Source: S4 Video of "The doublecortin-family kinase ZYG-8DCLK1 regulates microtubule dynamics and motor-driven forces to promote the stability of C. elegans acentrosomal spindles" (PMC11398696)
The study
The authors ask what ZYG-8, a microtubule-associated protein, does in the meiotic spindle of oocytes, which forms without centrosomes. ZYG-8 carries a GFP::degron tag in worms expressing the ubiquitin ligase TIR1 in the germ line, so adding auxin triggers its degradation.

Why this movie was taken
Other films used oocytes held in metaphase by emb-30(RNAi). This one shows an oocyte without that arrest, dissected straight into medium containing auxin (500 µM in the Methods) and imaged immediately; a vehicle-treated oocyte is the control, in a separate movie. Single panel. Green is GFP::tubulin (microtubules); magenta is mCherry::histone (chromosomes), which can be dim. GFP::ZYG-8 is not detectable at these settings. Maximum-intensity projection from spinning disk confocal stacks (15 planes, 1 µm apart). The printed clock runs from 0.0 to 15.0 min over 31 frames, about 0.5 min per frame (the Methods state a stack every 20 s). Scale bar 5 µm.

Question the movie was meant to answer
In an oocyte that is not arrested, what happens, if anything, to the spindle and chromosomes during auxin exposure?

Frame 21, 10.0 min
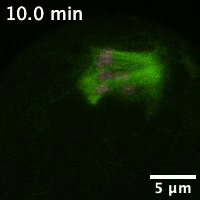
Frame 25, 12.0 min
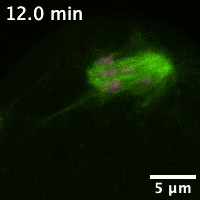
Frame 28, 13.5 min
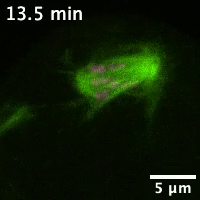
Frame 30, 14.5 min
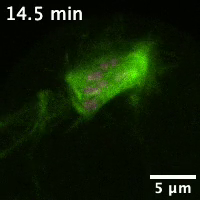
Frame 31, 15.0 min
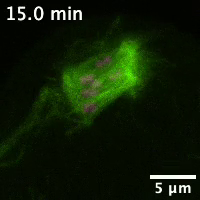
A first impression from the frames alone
A histone-free microtubule array seems to connect to the weaker end while the spindle moves toward it. Seen: a tubulin rod without visible histone is present by 12.5 min. A faint strand spans from it to the spindle's deep corner at 13.0 min. The rod then frays into curved strands that reach the weaker end by 15.0 min. Over the same time the spindle moves a few µm toward it while the oocyte outline barely moves. Inference: two acentrosomal arrays may have linked and be pulling together through motors on the shared strand, or cytoplasmic flow may carry both. A detached spindle fragment is possible but no detachment is seen. Loss of ZYG-8 could leave edge bundles free to engage cytoplasmic microtubules. None of this is explained by the background.

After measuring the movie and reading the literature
Stray microtubule bundle meets a weakened egg spindle
In one worm egg treated to remove ZYG-8, a bundle of microtubules carrying no visible chromosomes enters the view and comes up against the weaker end of the chromosome-separating spindle, with a faint line joining them in the flattened image, but nothing shows that it pulls the spindle.

What could not be tested comes first: contact in depth, cytoplasmic flow, tension on the strand, and auxin dependence. The movies are projections with one oocyte per condition, and my flow measurement failed. So what follows describes one event in one oocyte.

A C. elegans oocyte spindle has no centrosomes, and cytoplasmic microtubules stream around it (PMC11288632). Does a separate bundle link to the spindle after ZYG-8 removal, and do the two pull together?

The structures are real. A tubulin rod enters at the left edge at 12.0 min, not 12.5, and brightens. It carries no resolvable histone: blue signal 12 or less, against 52-56 on chromosomes. The strand is two things. First the spindle's deep corner puts out a spike that stops short of the rod. Then, at 13.0 to 14.0 min (3 of 3 frames), a faint line spans the gap, stronger than all 150 random lines per frame; at 12.5 min only about half of the gap line is above background, although it too beats the random lines. By 15.0 min the frayed rod lies 0.46 µm from the spindle in projection.

Pulling is not shown. The spindle moves 2.8 µm in the last three minutes, but 3.4 µm earlier with no rod linked, and a vehicle spindle moves up to 2.9 µm. It starts left before the line is continuous, and the rod tip does most of the closing. Against my reading, the spindle reverses within one frame of the rod appearing, and the two do converge. Opposed motion with counter-clockwise turning fits shear flow, or a tether.

Other movies are mixed. A similar encounter appears in 1 of 5 opened: auxin S2, where a cortical bundle meets a pole that had been descending since the first frame. Among bipolar spindles that is 2 of 2 auxin and, in weaker form, 1 of 2 vehicle: in S1 a cloud touches the spindle in the first minute, while S3 shows none. Monopolar auxin S6 has only faint wisps.

The passages read do not describe the event. S3E Fig ends at 11.0 min, before the rod, and Fig 3A does not point out the S2 bundle. The paper does report a monopolar spindle joining its polar body. In print the nearest is ZYG-9/TAC-1 loss, where mobile extra poles near the metaphase spindle often fuse with it, with none in 19 controls (PMC9851561). Left as new is one rod-shaped example under ZYG-8 depletion.

My verdict: observation confirmed, link likely but unproven in depth, traction unsupported, cause untested.

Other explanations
1. Active traction along the strand, about 20%. For: convergence, left end tips toward the rod, line present, reversal close in time. Against: motion starts by frame 26 before a continuous line, and is no faster than vehicle motion; no tension test.
2. Rotational streaming or shear alone, with contact only apparent in projection, about 20%. For: spindle moves left while the deeper rod moves right and the axis turns counter-clockwise, as one shear flow would give. Against: the continuous line at frames 27-29 and fraying up to the pole. Flow unmeasured: correlations in cytoplasm without rod were mostly about 0.2-0.35 with erratic shifts (some early frames higher but erratic), while the spindle itself was tracked at 0.46-0.75.
3. Sperm-associated microtubules, about 3%. For: spindle-to-sperm microtubule bridges are published (PMC11288632). Against: control sperm stayed at least 18 µm away there; no DNA visible here, although unlabelled paternal DNA is not excluded.
4. Detached spindle fragment, about 2%: it enters from the field edge and no detachment is seen.
Noise or display artefact: unlikely, given the random-line test and presence over seven frames. Frame order was not separately tested beyond the printed clock and continuous motion.

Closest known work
NEAREST: PMC9851561 (opened in part). zyg-9 or tac-1 ts oocytes upshifted at metaphase formed small ectopic poles in cytoplasm near the spindle (5/17, 8/12, 8/18; 0/19 controls), mobile and often fusing with an established pole. Same: a mobile extra array meets a bipolar spindle's pole after acute loss of a microtubule regulator. Left as new: one example under ZYG-8 depletion, a long rod rather than a focus, with a bridging line; no pole marker.
PMC11288632 (opened in part): cytoplasmic microtubules are normal in meiotic embryos; a bundle bridged spindle and sperm in 5/5 close approaches after ATX-2 plus KLP-7 depletion.
PMC11312516 (opened in part): PLK-1 loss gives ectopic asters that converge (7/7), controls 0/7.
PMC7328010 (opened in part): zyg-9 knockdown raises cortical microtubules.
PMC11398696 (source): polar body joining.
PMC9757581 (opened in part): discusses ectopic asters after ZYG-9 RNAi.
PMC5450848 (Gigant 2017, KLP-7) could not be opened; known only through citations.

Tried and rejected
Cytoplasmic flow by patch correlation: low, erratic peaks, so no conclusion; later high values come from windows that include rod or spindle processes.
First threshold for rod tip position clipped at the analysis border; replaced in a check.
Off-spindle brightness compared across movies: contaminated by spindle halo and, in S3, by the polar body and a neighbouring embryo, so not used as an auxin test; S3 centroid jumps late and was discarded.
Spindle speed as evidence for pulling: rejected, same range as vehicle.

